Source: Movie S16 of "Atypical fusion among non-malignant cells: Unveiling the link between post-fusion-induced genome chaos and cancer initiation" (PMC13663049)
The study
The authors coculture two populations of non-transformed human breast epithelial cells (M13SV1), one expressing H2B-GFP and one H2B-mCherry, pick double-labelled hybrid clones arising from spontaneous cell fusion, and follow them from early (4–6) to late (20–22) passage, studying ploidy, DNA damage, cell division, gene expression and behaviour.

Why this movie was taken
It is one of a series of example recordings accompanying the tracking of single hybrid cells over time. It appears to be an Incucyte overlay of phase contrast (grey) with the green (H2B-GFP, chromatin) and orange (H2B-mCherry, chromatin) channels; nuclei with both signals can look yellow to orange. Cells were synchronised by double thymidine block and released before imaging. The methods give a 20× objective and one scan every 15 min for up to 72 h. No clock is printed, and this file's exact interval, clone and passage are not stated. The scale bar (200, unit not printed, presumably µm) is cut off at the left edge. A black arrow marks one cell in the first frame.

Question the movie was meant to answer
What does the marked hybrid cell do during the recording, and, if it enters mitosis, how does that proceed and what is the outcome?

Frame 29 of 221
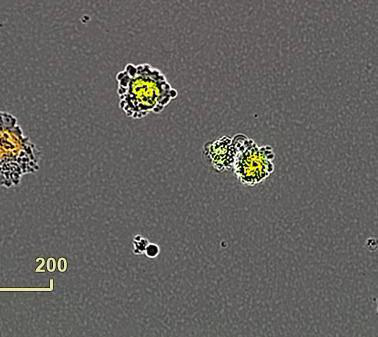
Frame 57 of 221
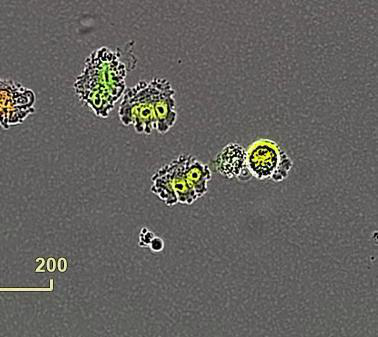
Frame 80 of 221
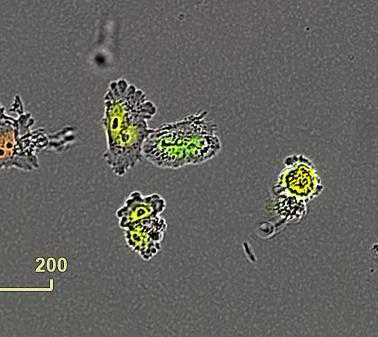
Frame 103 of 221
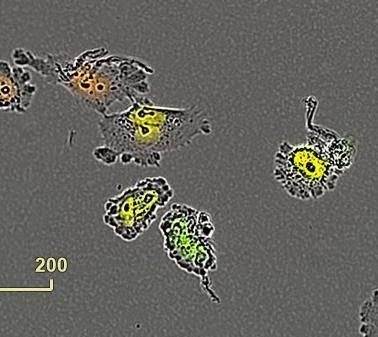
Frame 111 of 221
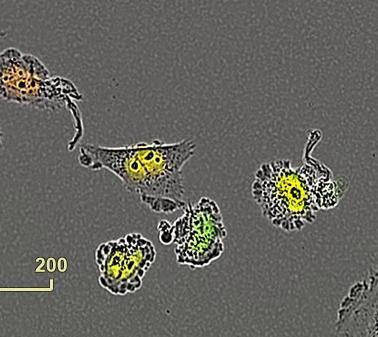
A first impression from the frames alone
The hybrid's long rounding may be an aborted or stalled entry into mitosis, followed by exit without division. Seen: the hybrid rounds from about frame 30, almost the same scan in which the neighbour becomes a mitotic sphere (about frame 31). It stays domed with mottled chromatin and marginal lobes until about frame 80, then respreads with one nucleus. The lower daughter passes through a similar look, a bright-rimmed dome on a lobed skirt with nucleolus-like gaps still present (frames 113, 120, 126), relaxing once and later becoming a smooth sphere and dividing. Inference: the dome could be a reversible pre-mitotic state that the lower daughter leaves by dividing and the hybrid leaves by backing out. Known from other work: stressed G2 cells can withdraw from mitotic entry and re-replicate. The notes favoured poor adhesion, which remains possible, as does mitotic slippage.

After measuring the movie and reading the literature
One fused cell rounds without dividing, then enlarges
One fused breast cell stayed half-rounded for about 50 pictures (roughly half a day if one was taken every 15 minutes), was not seen to divide, and then flattened with one nucleus that looked larger later; the film cannot show whether it began mitosis and backed out or merely held on poorly to the dish.

The tests that would decide this finding, a cyclin B1 or envelope marker, DNA content and more cells, cannot be run on this film. What follows rests on one hybrid.

The rounding is real. The cell domes at about frame 29, stays domed past 80, and is flat again with one nucleus by about 103. A halo measure gives 0.52 before, 0.85 during (48 of 50 frames above 0.7) and 0.52 after. Three dividing neighbours reach 0.94-1.00 as spheres. The hybrid reaches 0.95 in 9 of 50 frames, never more than two in a row. At a looser cut-off of 0.90, however, it has two five-frame runs (39-43, 50-54), as long as a mitosis here, so the measure alone does not exclude one. Against mitosis, by eye, are the lobed skirt, a nucleolus-like gap at 58-64, and the absence of plate, furrow or second nucleus.

The likeness to the lower daughter holds: a partial rim, relaxation, 0.65-0.88, then a sphere and division. But only 1 of 3 dividing cells did this; the neighbour and upper daughter became spheres in about one scan. The dome is compatible with preparation for mitosis, not diagnostic of it.

One event was missed. A floating dead-looking body appears at frame 23, attaches at 24-26 just before doming, and is seen there to the end. The outline had already shrunk, so it is unlikely to be the only cause, but it weakens the argument from rounding in step with the neighbour. The cells had also been reseeded hours earlier. In S9 one marked hybrid is domed from the first frame and later spreads with one large nucleus; in S6 a nucleus enlarges in a flat cell. The full spread-dome-respread sequence appears in 0 of 3 other independent movies.

Apparent nuclear area is the same just after the dome as before (974 versus 963 px) and about doubles later. Flattening contributes, and DNA content is unknown.

The paper already names the outcome: this file is pixel-identical to S7, "Hybrid cell underwent endocycle", while the S16 caption promises a tetrapolar division not seen here. The main Fig. 3 image could not be viewed. G2 exit and slippage are known from reporter work (PMC12871375); what remains new is an unexplained half-rounded phase in one cell. I put poorly attached interphase at 50%, reversal at 25%, slippage at 15%, the attached body alone at 10%. The most useful practical result is the duplicated supplementary file.

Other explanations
1. Aborted or stalled entry into mitosis (late G2 or prophase reversal), about 25%. For: onset at 29 versus the neighbour's sphere at 31; 1 of 3 dividing cells (lower daughter) passed through a similar partial dome (0.65-0.88), relaxed once, then divided; adhesion loss in G2 hours before mitosis is established in HeLa (PMC6122981). Against: 2 of 3 dividing cells (neighbour, upper daughter) became spheres in about one scan without that stage; one coincidence in time; no condensation or envelope marker resolvable.

2. True mitosis, short or prolonged, with slippage, about 15%. For: mottled chromatin; rim >=0.90 for 5 consecutive frames at 39-43 and at 50-54, matching the roughly 5-scan spheres of dividing cells; 15 min scans could miss detail. Against: lobed skirt retained in most of those frames, no more than 2 consecutive frames >=0.95, nucleolus-like gap at 58-64, one compact nucleus afterwards. The rim test alone does not exclude it.

3. Response to the attached body as sole cause, about 10%. For: timing. Against: retraction began earlier, and the cell respread with the body still attached. No second contact event was available as a test.

Frame splice: excluded. Focus: neighbours are sharp in the same frames, so unlikely.

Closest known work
Nearest opened: PMC12871375 (passages). Breast cancer cells under genotoxic drugs duplicate their genome by G2 exit and endocycling, or by mitotic entry (envelope breakdown and rounding), 10-35 h in mitosis, slippage and one reformed nucleus. Same: both routes give a large mononucleate cell. Differs: drugs, reporters, not fusion hybrids. Left as new: only the half-rounded, skirted phase in one hybrid, with cause unknown.

PMC13663049 (source, opened): captions the same pixels as an endocycle; the dome is not discussed in passages read.

PMC12316910 (passages): G2 DNA damage causes p53/p21-dependent bypass of mitosis to tetraploid G1. Same class of outcome; differs in cells, damage and FUCCI reporter.

PMC6122981 (passages): adhesion complexes are lost in G2 before mitosis. Supports a pre-mitotic retraction; the passages read do not describe half-day domes that back out.

PMC7619399 (cyclin E stress, mitotic bypass) and PMC5007458 (antephase withdrawal): abstract only, not opened.

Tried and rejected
Overlay signal as DNA proxy: rejected, values are clipped and change with cell height. Two earlier tracks of the hybrid jumped or were lost (a check in several frames; a check after frame 35); rim values were recomputed on the a check track, leaving 27, 36 and 37 unmeasured. Rim >=0.95 as proof of no mitosis: rejected, because at >=0.90 there are 5-frame runs. Chromatin texture (coefficient of variation 0.70-0.85 in the dome, 0.64-0.65 at 17-20) points towards more mottling but was not used as evidence of condensation, since retraction and defocus also raise it. S7 and S17 as independent replicates: rejected, duplicates. Not run: rim measure on S9, a flattening control on other nuclei.

